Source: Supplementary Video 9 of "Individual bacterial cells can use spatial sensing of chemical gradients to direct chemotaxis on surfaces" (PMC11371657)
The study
The authors use microfluidic devices, cell tracking and a fluorescent reporter to ask how surface-attached P. aeruginosa, which move by pili-based twitching, sense chemical gradients.

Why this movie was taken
It is one of 16 fields of view of cells exposed to a gradient of succinate (a chemoattractant, 0 to 2 mM) whose direction is switched by 180° about every 45–60 min. The cells are PAO1 ΔpilT expressing PilT–YFP, a fusion to the pilus retraction motor; YFP fluorescence is shown in white/grey. False-colour blue is a dye which, in this movie, marks the medium WITHOUT succinate, so dark areas are high in succinate. The arrow at the bottom points towards increasing succinate. Flow runs from top to bottom. Single panel; YFP images about every 2.5 min; printed clock 0.0 to 122.5 min; scale bar 10 µm. Playback pauses at some point and cells may carry annotations, so some frames may repeat.

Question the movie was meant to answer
What happens to PilT–YFP distribution and cell movement, especially in stationary cells, when the gradient direction changes?

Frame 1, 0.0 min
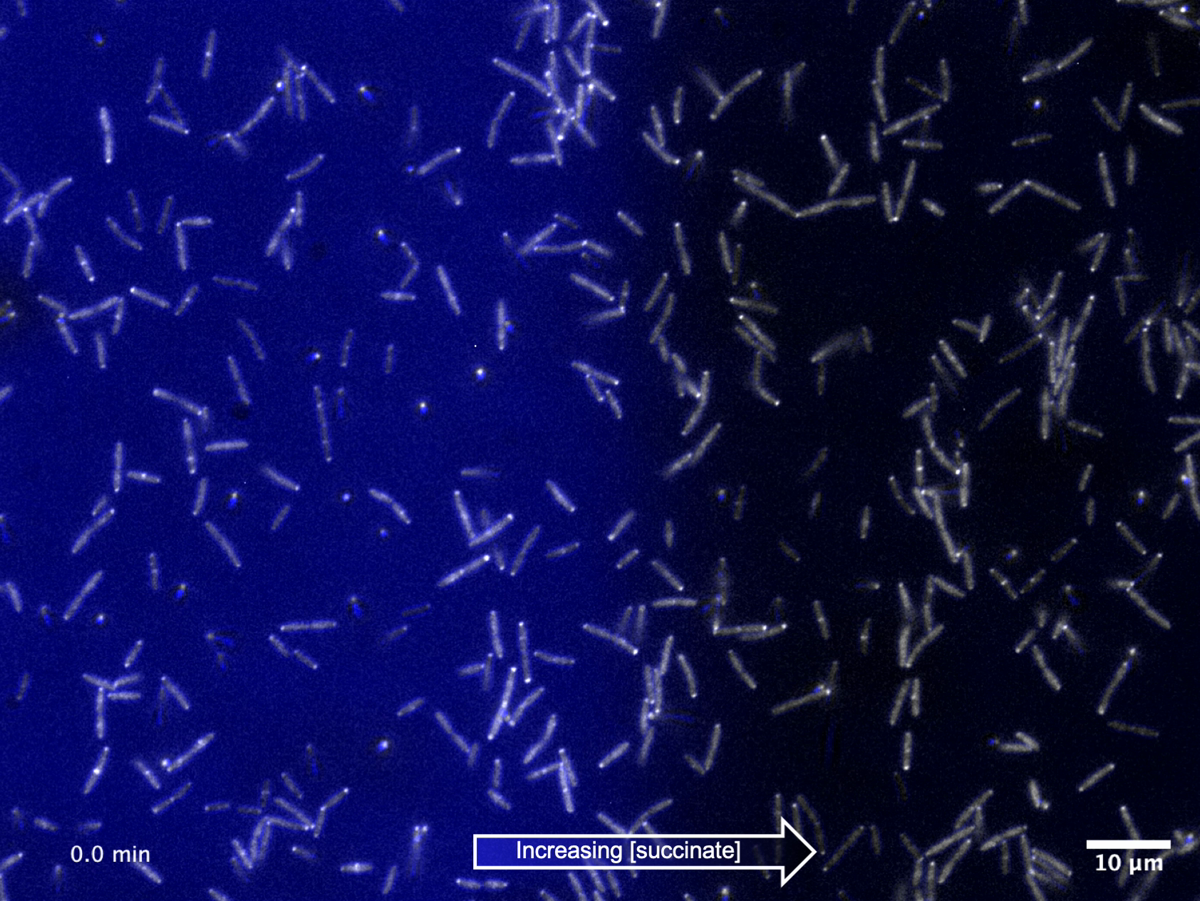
These surface-attached P. aeruginosa crawl by twitching: at a cell pole, type IV pili extend, grip the glass and are pulled back in by the ATPase motor PilT, dragging the rod along. Every cell here carries PilT–YFP in place of native PilT, so fluorescence shows where the retraction machinery gathers. From other work, PilT tends to concentrate at the leading pole of a twitching cell, and a reversal requires the active pole to switch; the Pil-Chp chemosensory system helps control this.

Right now the cells sit in a lateral succinate gradient, dye-marked succinate-free medium on one side and the succinate-rich region on the other, with a fairly steep transition between them. Most rods show a dim cytoplasmic pool of PilT–YFP, and many add a compact polar focus, some at one pole, some at both; others have no distinct focus. Rods point in many directions, singly or in small clusters, with no obvious common alignment to the gradient. A few blurred cells are probably partly lifted off the surface.

One frame cannot reveal who is moving. The coming gradient reversal tests whether cells relocate PilT toward the new up-gradient pole. Stationary cells matter most: if they repolarise without travelling, they need not move through the gradient to sense its direction.

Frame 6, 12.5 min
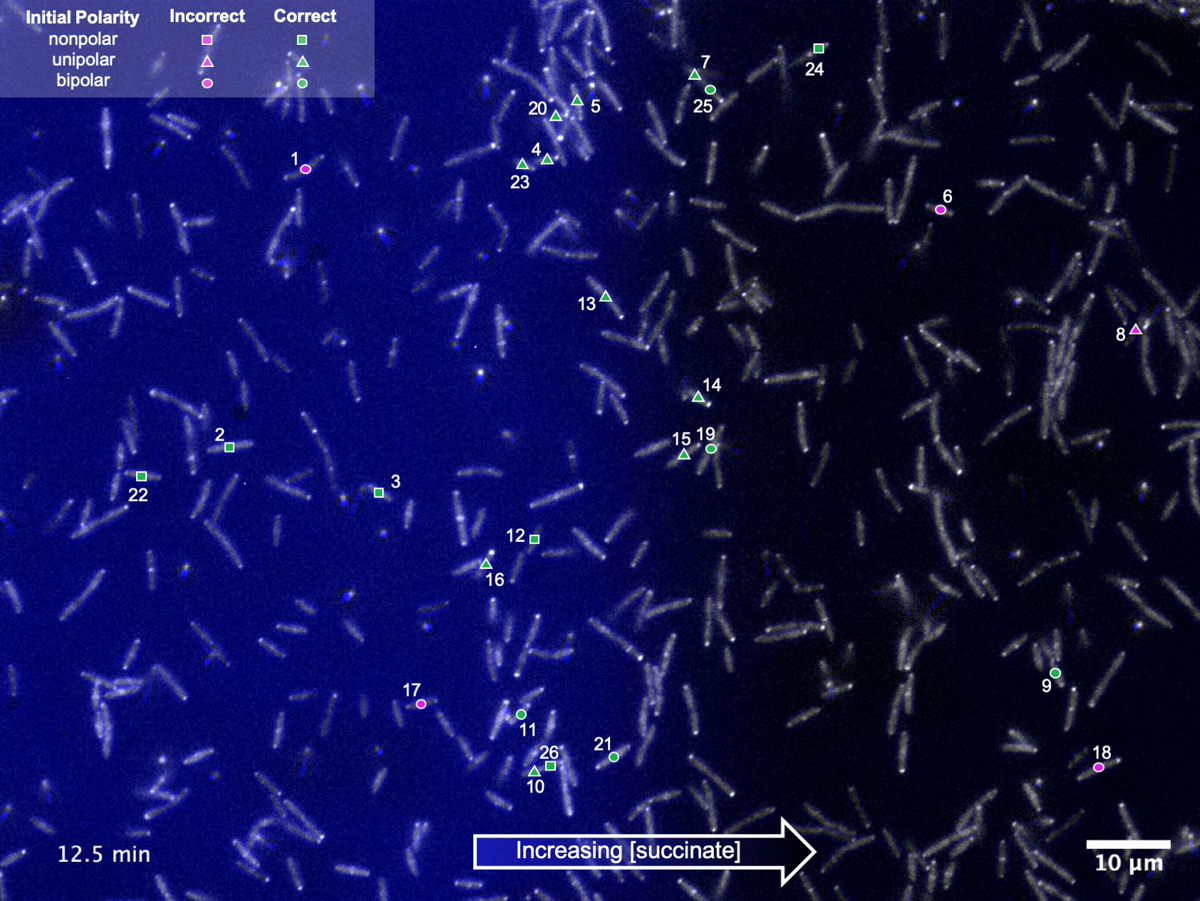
While the gradient still points the same way, the population keeps twitching at different rates. Some rods pivot, slide or change neighbours within minutes, especially just on the succinate-rich side of the transition, while others scarcely leave their place in 12.5 min. Short moves and turns fit pili attaching, retracting and letting go, though flow can also swing a loosely held rod. I see no clear collective drift toward succinate.

PilT–YFP foci persist at many poles but brighten, dim or appear in others, so motor pools probably exchange with the cytoplasm, although slight tilting out of focus would also change their brightness.

The authors now mark 26 cells by initial PilT polarity: 6 nonpolar, 11 unipolar and 9 bipolar. They label 21 correct and 5 incorrect, four of those five bipolar. This presumably scores repolarisation after the coming reversal; the gradient has not yet switched, so that response is not visible here.

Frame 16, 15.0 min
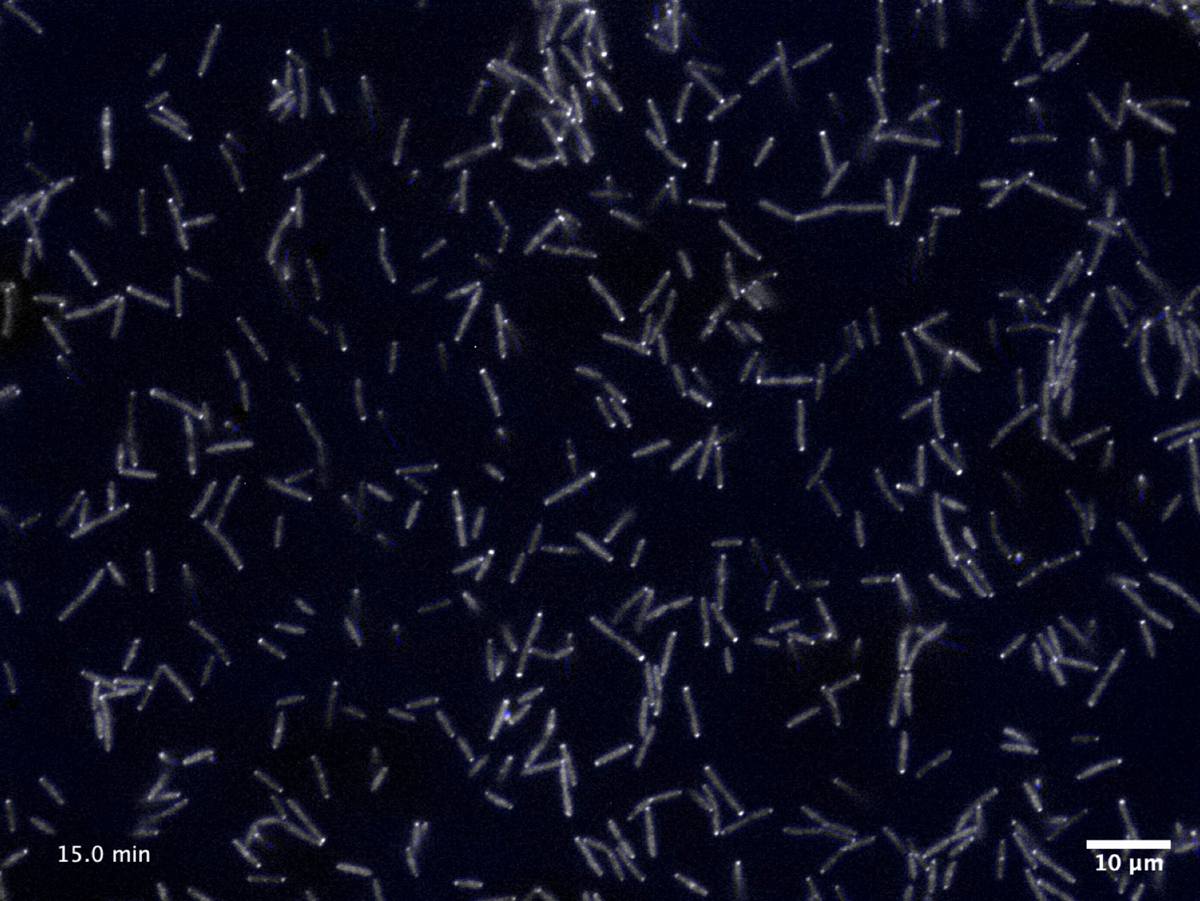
The cells have lost the imposed lateral gradient. The dyed, succinate-free stream has vanished from the half it filled at 12.5 min and the direction arrow is gone, so a single undyed stream now probably fills the channel before the reversed gradient arrives. Dye haze is as low everywhere as it was on the succinate-rich side, so every cell is probably bathed in succinate-rich medium: cells on the formerly dyed side get a sharp rise, while the others see little change in level but lose the gradient. In other movies of this series the whole field likewise takes on one medium at the switch, which argues against a mere pause in dye delivery.

Most rods hold their place and angle, showing that the fluid exchange did not strip them off. A minority pivot or slide, including some in the small clusters on the formerly succinate-rich side, at about the pace of earlier twitching.

Many poles keep their PilT–YFP foci, and I see no collective shift toward one side. Foci on the formerly dyed side stand out more partly because the background is darker, so that is not evidence of PilT recruitment.

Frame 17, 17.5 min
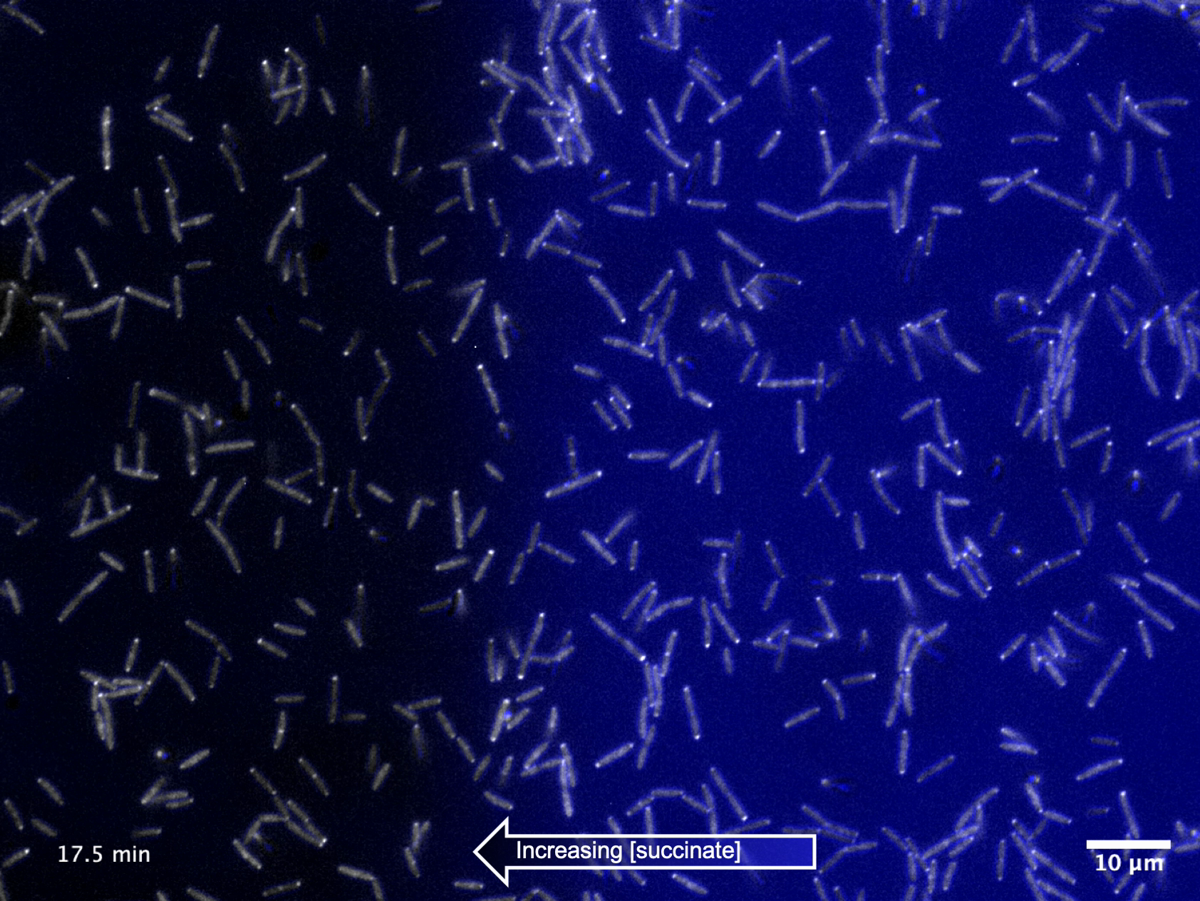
The cells are again in a lateral succinate gradient, and coming straight after the changeover it is presumably the reversed one. Succinate-free dyed medium now covers the side with the large, dense clusters, while the more scattered cells on the other side sit in succinate-rich medium. For a rod lying along the gradient, the pole that faced up-gradient should now face down-gradient. Absolute levels changed too, so a later response could not be put down to gradient direction alone.

The cells have had at most a few minutes to react, and I see no collective change in polarity. Many stationary rods keep PilT–YFP at the same pole or poles. On the succinate-rich side, a few rods pivot or leave, and others join a neighbour to form a new V-shaped pair, much as before the switch. Repolarising probably takes longer, as PilT must leave one pole and gather at the other. Dye haze makes foci on the dyed side harder to judge.

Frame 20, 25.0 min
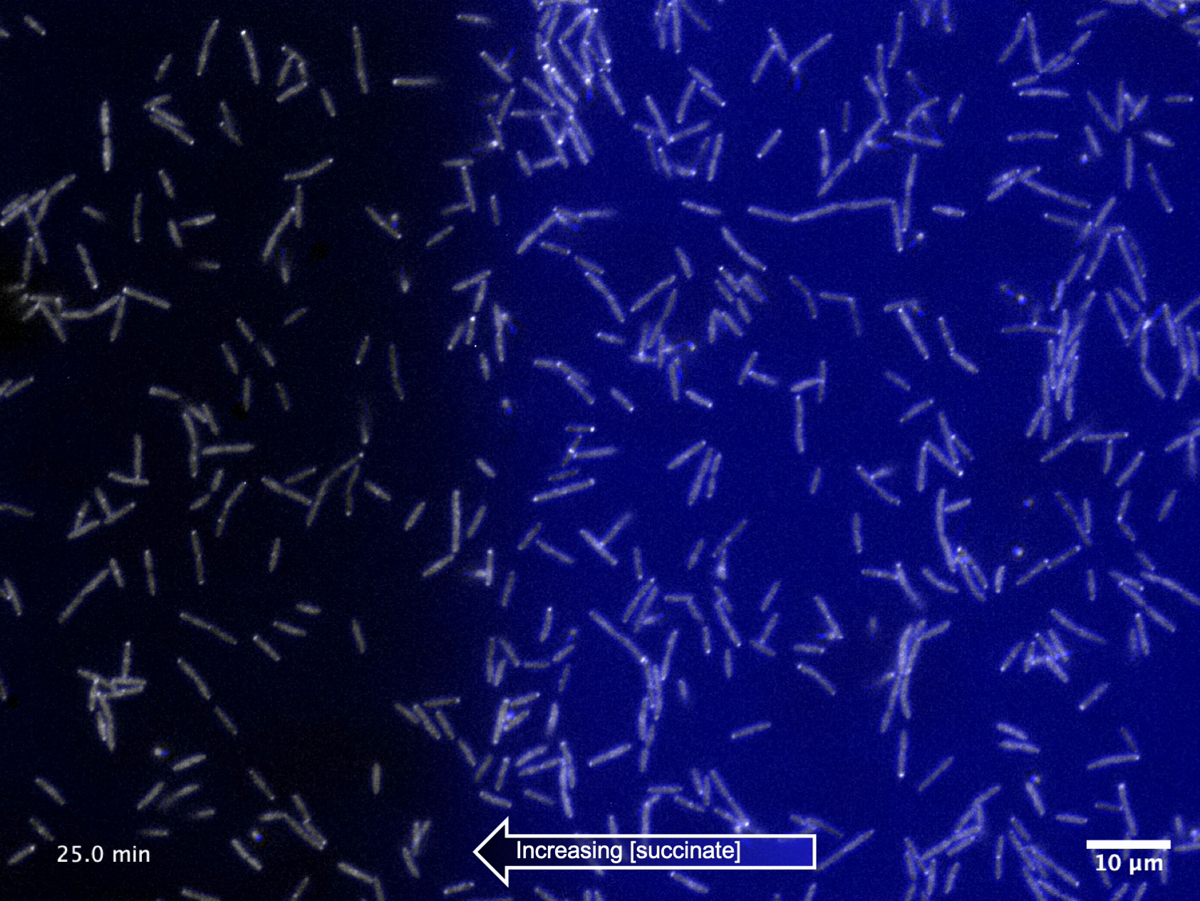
The reversed gradient has been stable for at least 7.5 min, and some rods just inside the succinate-poor side now travel up it. One lying along the gradient glides about 7 µm toward succinate, across the flow, with a PilT–YFP focus at its leading pole, as expected if pili there pull it. It was already creeping that way before the switch, so it did not need to repolarise. A shorter rod nearby advances about 5 µm the same way, also with a bright leading pole.

A stationary cell shows something different. A long rod marked unipolar and correct starts with one strong focus, about twice its body brightness, at its down-gradient end. By 25 min that focus has faded while the up-gradient pole has brightened, though the cell has hardly moved. The two poles change in opposite directions, which a focus change affecting the whole cell would not readily explain. Many other rods keep their old polarity, and flicker is common, so this needs to last.

At the transition, another rod climbs about 6 µm against the flow with its PilT-rich pole leading, and ends as two shorter rods, so division is also resetting which poles exist.

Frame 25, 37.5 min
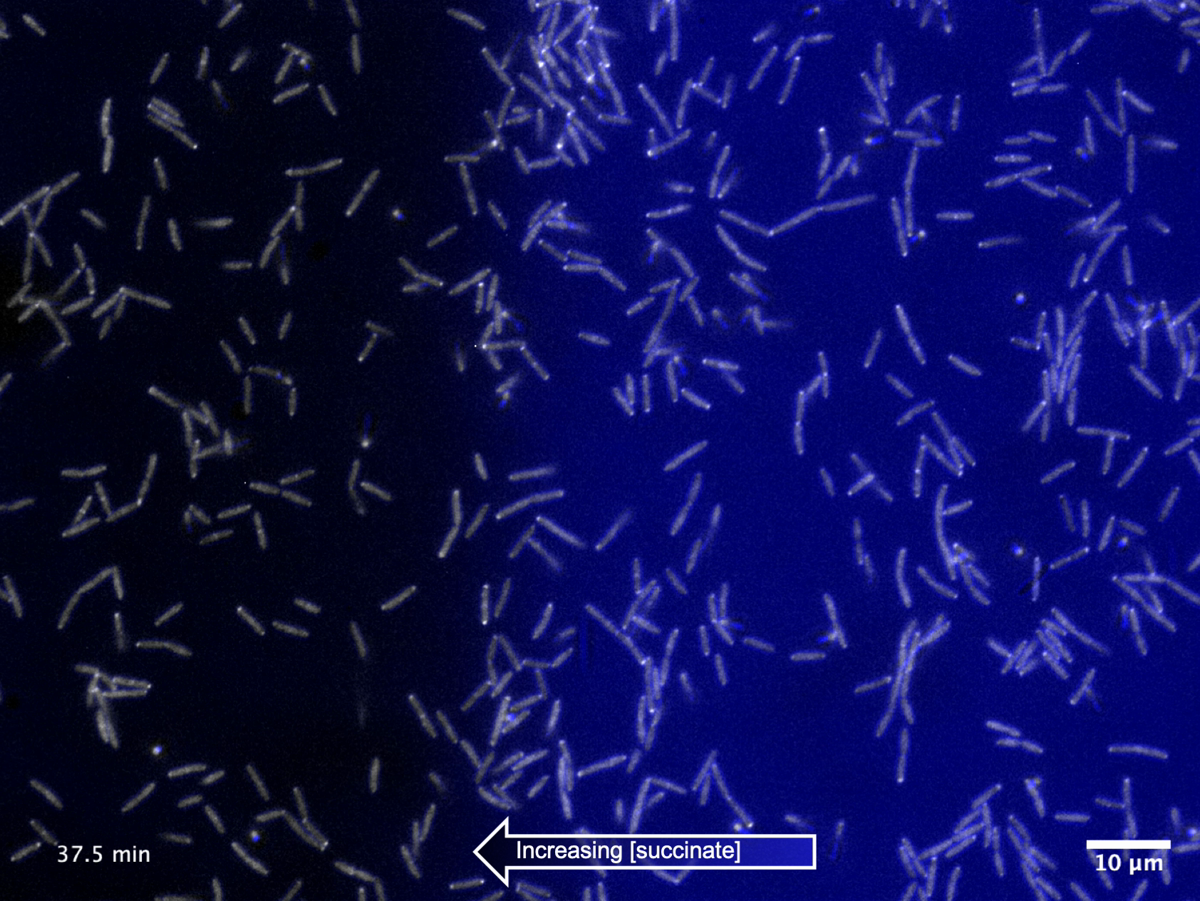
One stationary cell has now moved its PilT–YFP to the new up-gradient pole, and then travels that way. The long rod whose down-gradient focus had faded keeps both poles bright at 27.5–30 min, then its up-gradient pole stays the brighter from 32.5 min. The cell bends at its middle and its front half slides up-gradient, so it repolarised over roughly 10–15 min before moving far, while also dividing.

Other rods continue toward succinate. The aligned rod just inside the succinate-poor side goes about 7 µm further, its leading pole still PilT-rich; a longer bipolar rod goes 4–5 µm, mostly early; a third goes about 5 µm in steps; and a hinged pair joins the cells at the transition. Flow runs across this direction, so pili at the up-gradient poles probably pull.

Not every cell agrees. A bipolar rod deep in the succinate-poor region, marked incorrect, moves about 3 µm down-gradient, which suggests the labels score response direction. Another stationary unipolar rod starts gaining a second, up-gradient focus while keeping its old one. Many rods stay put, but of the isolated rods that do move, more go up-gradient than down.

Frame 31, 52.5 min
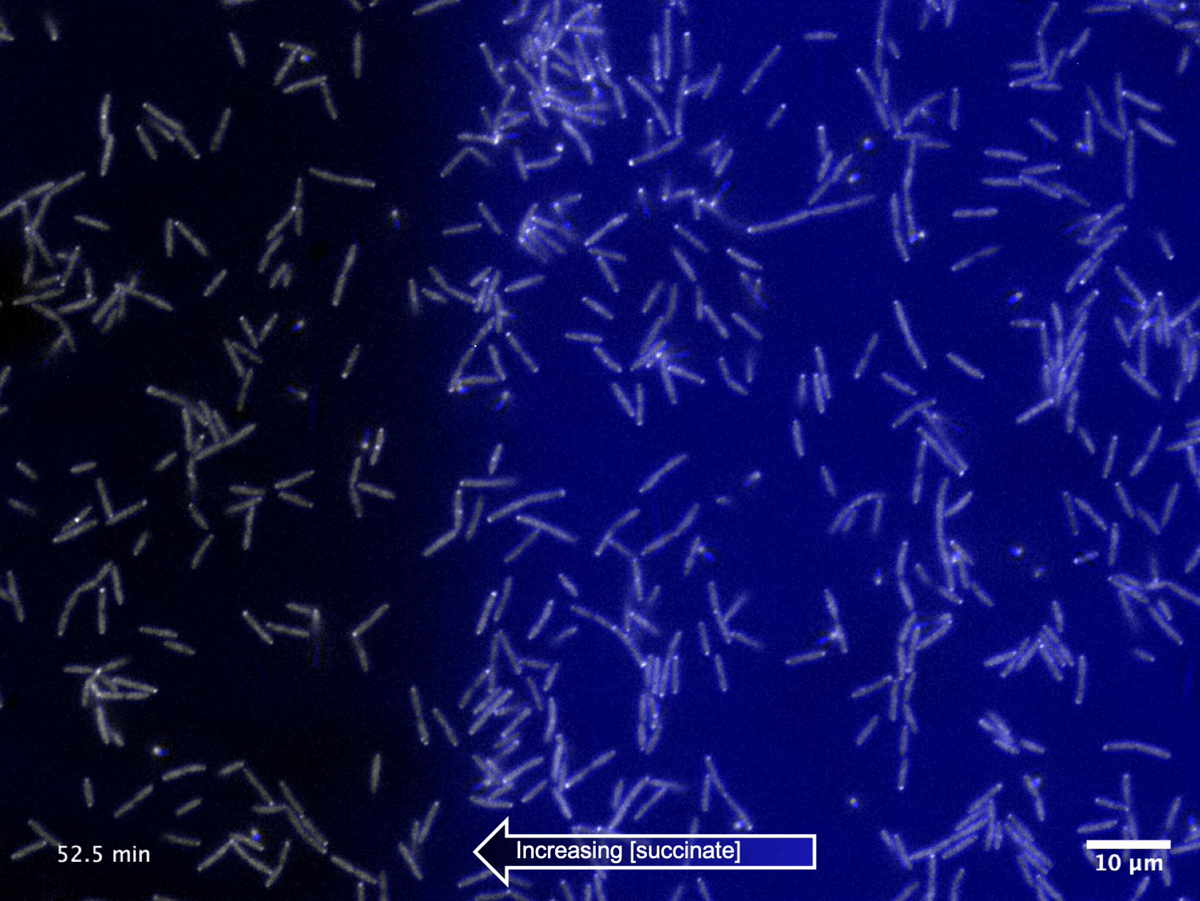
Several rods now advance up the gradient with PilT-rich poles leading. The up-gradient daughter of the cell that repolarised in place moves about 7 µm toward succinate, its leading pole bright in several images, so the new polarity lasted and was used. The long-distance rod adds about 6 µm and reaches the transition, and another daughter from a recent division goes about 5 µm. Among isolated rods I could track, ten moved more than 1.5 µm up-gradient and four down.

Deeper in the succinate-poor region, a rod marked correct creeps about 3 µm up-gradient. Its focus was at the opposite, now trailing pole at 17.5–25 min and faded there while the rod was nearly still; flow could contribute to its sideways drift. Nearby, a stationary rod keeps its old down-gradient focus but by 42.5–45 min has a comparable one at the up-gradient pole, so it becomes bipolar rather than switching cleanly, then pivots into a cluster. A bipolar cell marked incorrect, on the succinate-rich side, moves about 3 µm down-gradient.

Other rods form a triangle at the transition, and a rosette blurs as cells apparently tilt off the glass. The transition shifts about 5 µm toward the succinate-rich side, so cells there experience falling succinate without moving.

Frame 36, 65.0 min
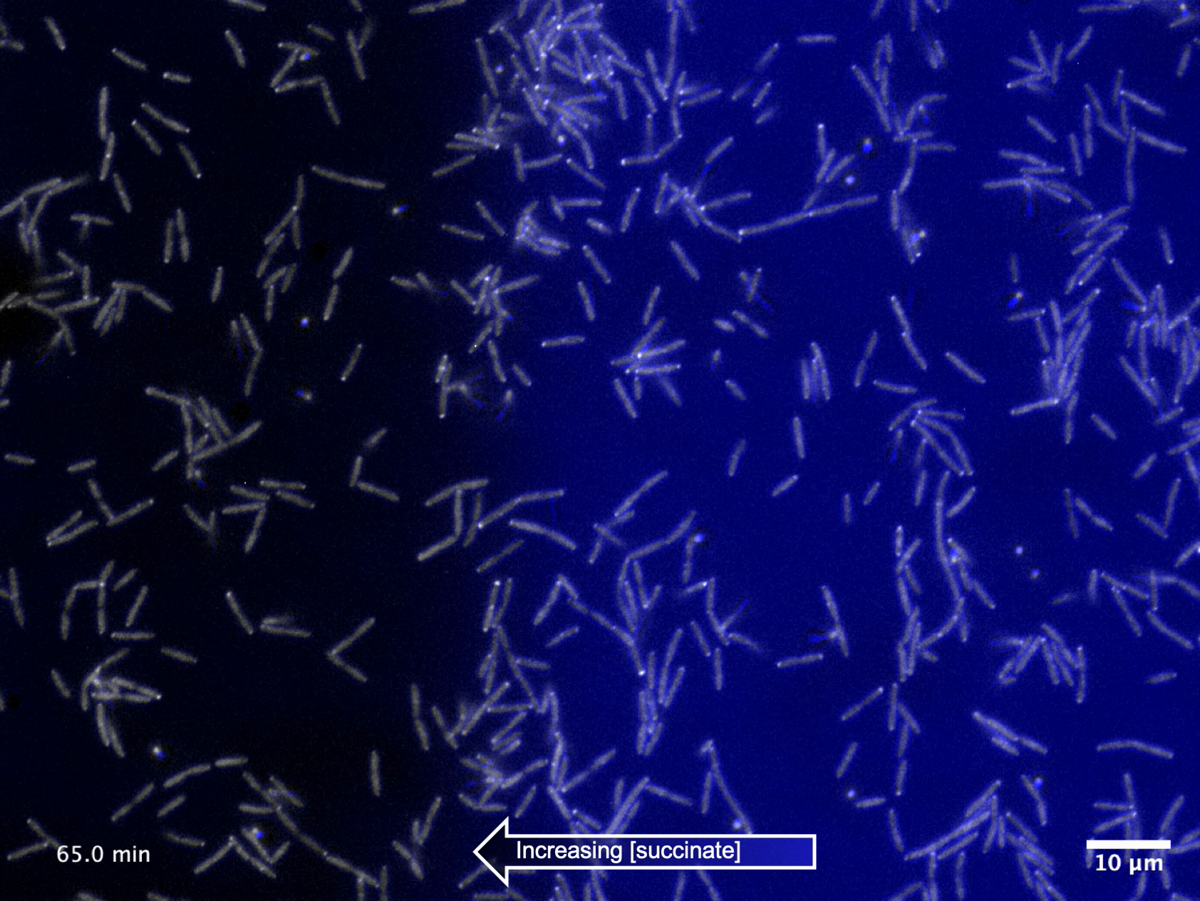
Individual cells keep moving up the gradient, while others gather or reorient without obvious direction. At the transition, the long-distance rod slides about 4 µm further toward succinate, a little in each image, past an upright neighbour that stays put. Its leading pole carries a clear PilT–YFP focus until about 60 min and is brighter than its trailing pole, as it has been since the switch. It has now covered about 25 µm in under 50 min, roughly 0.5 µm per min across the flow, so steady chemotaxis-like travel here reflects a polarity that was kept, not one that was switched.

The triangle of rods instead breaks open abruptly between 57.5 and 60 min. One rod ends up nearly upright and its neighbours blur, as if an attachment let go and some cells tilted off the glass. Deeper in the succinate-poor region, rods regroup into a star with PilT-bright poles near its hub. The rod that had become bipolar slides about 3 µm up-gradient within it with both poles still bright, so contact and crowding may help set direction.

Many stationary cells retain their foci, with no common polarity shift. The transition drifts about 5 µm into the succinate-poor side, so nearby cells experience rising succinate even without moving.

